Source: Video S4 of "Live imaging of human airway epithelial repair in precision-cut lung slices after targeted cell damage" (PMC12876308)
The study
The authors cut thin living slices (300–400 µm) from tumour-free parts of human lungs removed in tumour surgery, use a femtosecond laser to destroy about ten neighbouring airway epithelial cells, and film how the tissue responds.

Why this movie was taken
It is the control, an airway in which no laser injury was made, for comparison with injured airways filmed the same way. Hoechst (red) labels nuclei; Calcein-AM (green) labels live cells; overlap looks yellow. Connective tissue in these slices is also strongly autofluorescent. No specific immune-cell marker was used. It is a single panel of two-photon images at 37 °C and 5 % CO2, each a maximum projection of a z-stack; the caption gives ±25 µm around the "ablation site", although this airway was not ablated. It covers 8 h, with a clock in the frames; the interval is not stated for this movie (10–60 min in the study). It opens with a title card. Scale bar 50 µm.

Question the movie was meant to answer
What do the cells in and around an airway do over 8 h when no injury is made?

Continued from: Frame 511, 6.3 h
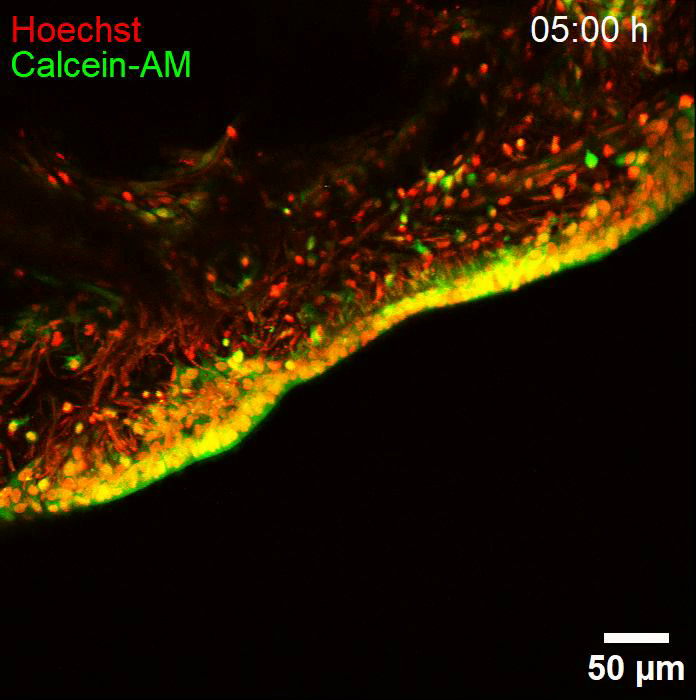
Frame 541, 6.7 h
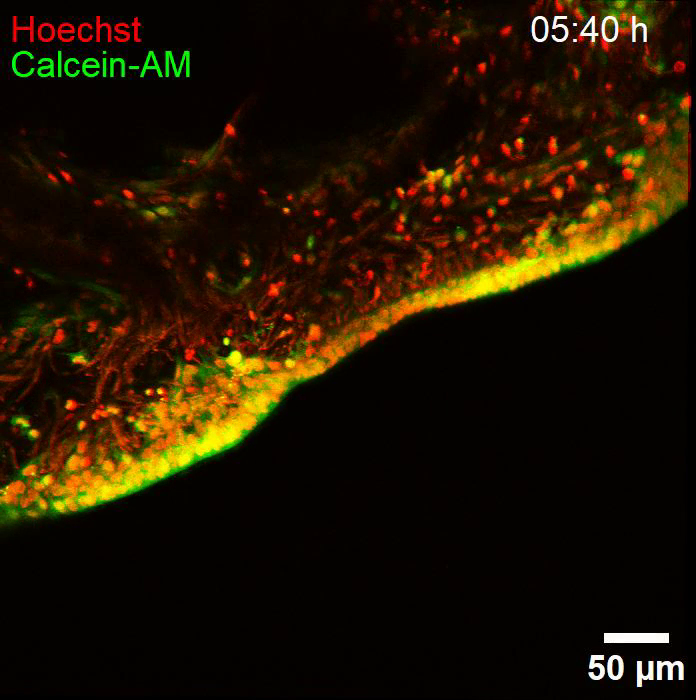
The uninjured lining stays closed through 5 h 40 min, but its middle stretch dims sharply. Calcein there falls from about 70% to half of the level in the neighbouring lining, and Hoechst falls too, though less, while more loaded cells leave view on the matrix side. The broad end keeps strong Calcein, the luminal contour holds, and there is no gap or debris. Dimming of both labels suggests that the middle is sinking or tilting out of the imaged volume; the larger Calcein loss leaves dye export or declining cell health possible.

Near the opposite end, the pear-shaped Calcein-positive cell becomes rounder by 5 h 20 min, keeps a fine process, and shifts about 5 µm while nearby nuclei move 2 µm or less. This is a hint of a leukocyte reshaping, but it has made similar to-and-fro shifts since the start and does not head for the epithelium. By 5 h 40 min most of its Calcein is gone. A Hoechst-positive nucleus lies almost where it was, so membrane rupture is possible, but that nucleus could be a neighbour its brightness had hidden. A depth change would also fit, because the elongated cell beneath the middle vanishes and the cluster dims in the same step.

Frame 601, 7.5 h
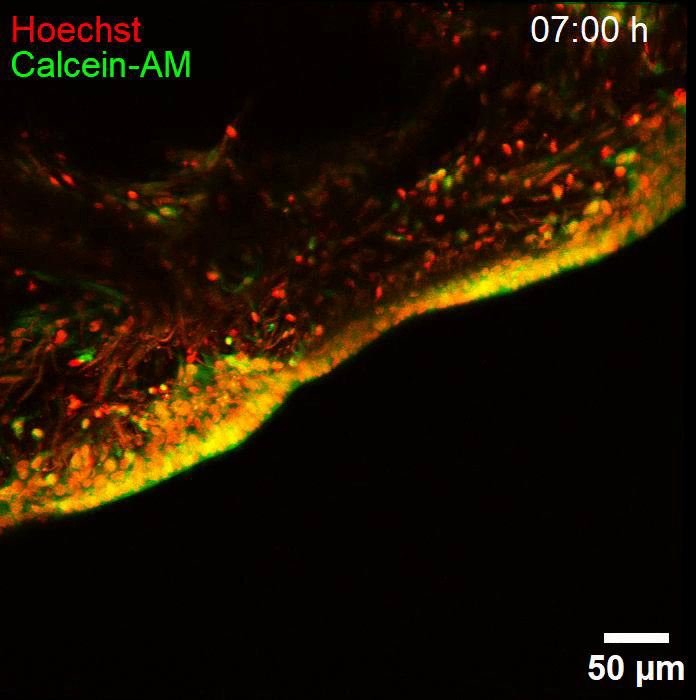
The uninjured lining stays closed through 7 h, while its middle stretch goes on fading and a leukocyte-like cell beneath it reshapes in place. Calcein along the middle drifts down to about 40% of the level in the neighbouring lining, with Hoechst down by about a third and its nuclei blurring. That fits the sheet there partly leaving the imaged volume, perhaps with real dye loss on top; both flanks keep clear Calcein and no gap opens.

By 6 h the bright Calcein-positive cell near the opposite end is visible again at its old site. If it is the earlier pear-shaped cell, its retained dye argues against the membrane rupture I considered. It is compact at 6 h 20 min, extends a fine process by 6 h 40 min, and stays within about 5 µm of its place among its neighbours, so it is not homing to the epithelium. It is missing at 7 h, but so is the bright cell at the bend that had held its place, while nearby matrix nuclei and fibres dim. A shared depth change explains this better than two simultaneous deaths or departures.

At 6 h 40 min only, an arc of Hoechst-positive spots crosses the lumen for about 190 µm. It is probably one floating cell or fragment, caught repeatedly as the z-stack was scanned, rather than many cells shed together.

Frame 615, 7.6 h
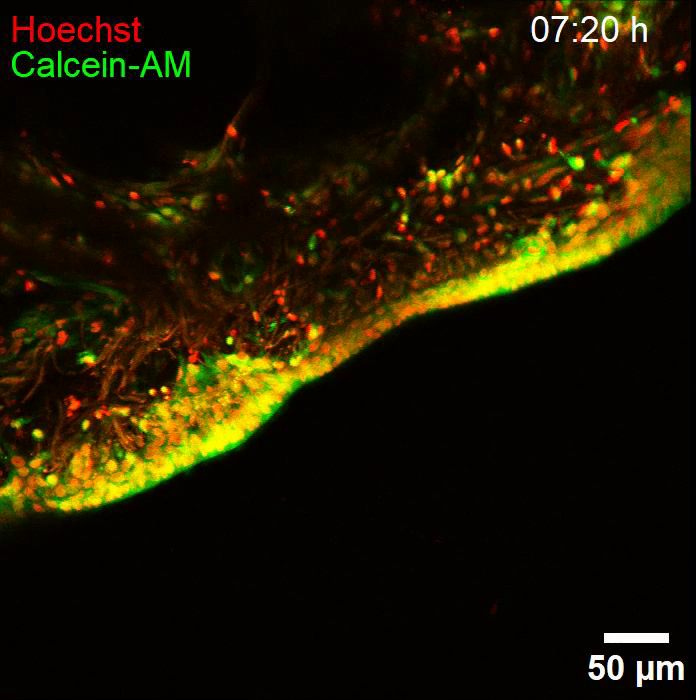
The uninjured airway lining is still closed at 7 h 20 min, and its apparent brightening is no proof of renewed health. Calcein strengthens relative to Hoechst along the whole lining, but the autofluorescent fibres gain in the same channel in the same step, so this is probably a change in detection. Against its neighbours the middle stretch is still at less than half of their Calcein. The epithelial row at the end beyond the broad one blurs and its nuclei slide several micrometres together, which is tissue or field drift and not cell movement.

The bright cell missing from the bend at 7 h does not come back into view, so its fate stays open. Another bright cell, about 60 µm along the lining from it, does return to its old place. Near the opposite end, a rounded, strongly Calcein-positive cell with a fine process also reappears, probably the leukocyte-like cell last seen at 6 h 40 min; its process points away from the epithelium, so it gives no sign of homing.

Beneath the bright stretch of lining, a Calcein-rich patch about 25 µm across brightens where a fainter one lay at 6 h and 6 h 40 min. The luminal contour barely moves and no repair-like spreading follows.

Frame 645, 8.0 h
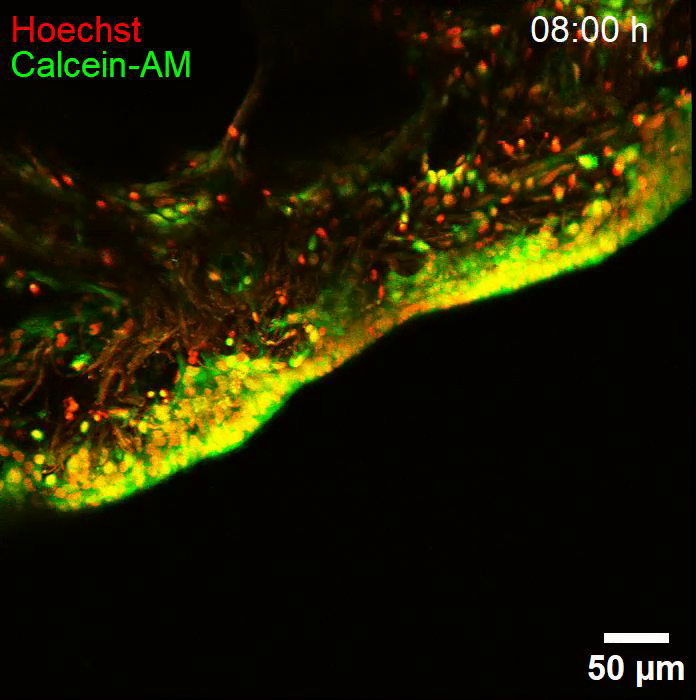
The uninjured airway finishes its 8 h closed, and the leukocyte-like cell beneath it changes shape more than position. Between 7 h 20 min and 8 h it drops its fine process and becomes broader and irregular. Its body shifts about 10 µm, but the nuclei flanking it slide some 7–8 µm the same way, leaving only a few micrometres of its own; it lies about 3 µm from where it was at 6 h 40 min. This fits a tissue-resident cell probing in place better than crawling. In mouse airways, bronchus-associated macrophages extend processes with little displacement of the body (PMC9560158).

Little else changes until 7 h 40 min. Then, within 20 minutes, a hazy Calcein-rich layer with few resolved nuclei appears on the matrix side of the middle stretch, beside a newly visible round gap, while the luminal contour holds. The elongated cell beneath the middle returns to its old place in the same step, so a depth change probably exposes living tissue there; diffuse dye in the matrix is the alternative. The lining of the middle itself still holds only about half of its neighbours' Calcein.

Without injury, then, this airway shows no sustained gap, directed spreading or leukocyte gathering. Apparent thickening or loss alone is poor evidence of repair or death.

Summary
The human airway lining is a pseudostratified epithelium, in which luminal cells and basal progenitors form a joined barrier above matrix, vessels and resident immune cells. Calcein requires active esterases and intact membranes, so its retention at both flanks reports that those lining cells stayed alive. From 00:00 to 08:00 h the imaged lining kept a smooth luminal contour, with no sustained gap or directed spreading.

The larger changes came mostly from the tissue shifting or tilting in the imaged volume. Both ends of the lining disappeared and returned between 02:20 and 02:50 h. The middle thickened by 02:00 h and thinned from 04:20 h, without debris. One change was gradual: from about 03:00 to 06:20 h the middle stretch fell from nearly equal to less than half of its neighbours' Calcein, and later lost some Hoechst too. The abrupt Calcein gains at 02:10 and 07:20 h also appeared in matrix fibres, so they are probably changes in detection. Beneath the lining, most traceable Calcein-positive cells held position, and several that vanished came back to the same place. Small bodies floated briefly in the lumen at 00:10, 02:00, 02:50, 06:40 and 07:20 h.

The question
Without laser injury, the epithelial cells stay together as a closed sheet, and cells around the airway neither gather nor travel visibly toward it. The movie answers this partly. It is clear about the absence of a repair-like response: the lining is continuous at 00:00, 01:10, 05:00 and 08:00 h. The study's injured airway, by contrast, carries debris on its lining and has many bodies, some Calcein-positive, in its lumen from about 03:30 h after the laser.

It is weaker on single cells. Depth shifts, projection and gaps between frames could hide small movements, division, scattered deaths or passing leukocytes. It is one airway without an immune or death marker, and Calcein brightness varies with depth, detection and dye loss, so full viability of the middle stretch is not shown.

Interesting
1. A Calcein-rich cell near one end stays within about 6 µm of one spot for 8 h, whenever visible, yet bears a fine process at 00:00–00:10 and 06:40–07:40 h and lacks it at 08:00 h. It could be a sessile macrophage probing in place, as bronchus-associated macrophages do in mice (PMC9560158). Confidence is high that it stays, moderate for reshaping, low for identity. Live CD45 and CD68 or CD206 labelling with frequent z-stacks, before projection, would test this.

2. The middle stretch loses Calcein while both flanks keep it. The sheet may sink locally out of the imaged volume, export dye through MRP1, which is strongly expressed in a bronchial epithelial model (PMC7247561), or be losing health. Confidence is high for the local dimming, low for its cause. Unprojected z-stacks, an MRP1 inhibitor such as MK-571 and a live death dye would separate these.

3. The tissue repeatedly shifts and returns, most clearly at 02:20–02:50 h. Airway smooth muscle changing tone could bow the slice, but stage or focus drift is at least as likely. Confidence is high for a reversible shift, low for a muscular cause. Fiducial beads beside the slice, with and without a bronchodilator, would separate these.

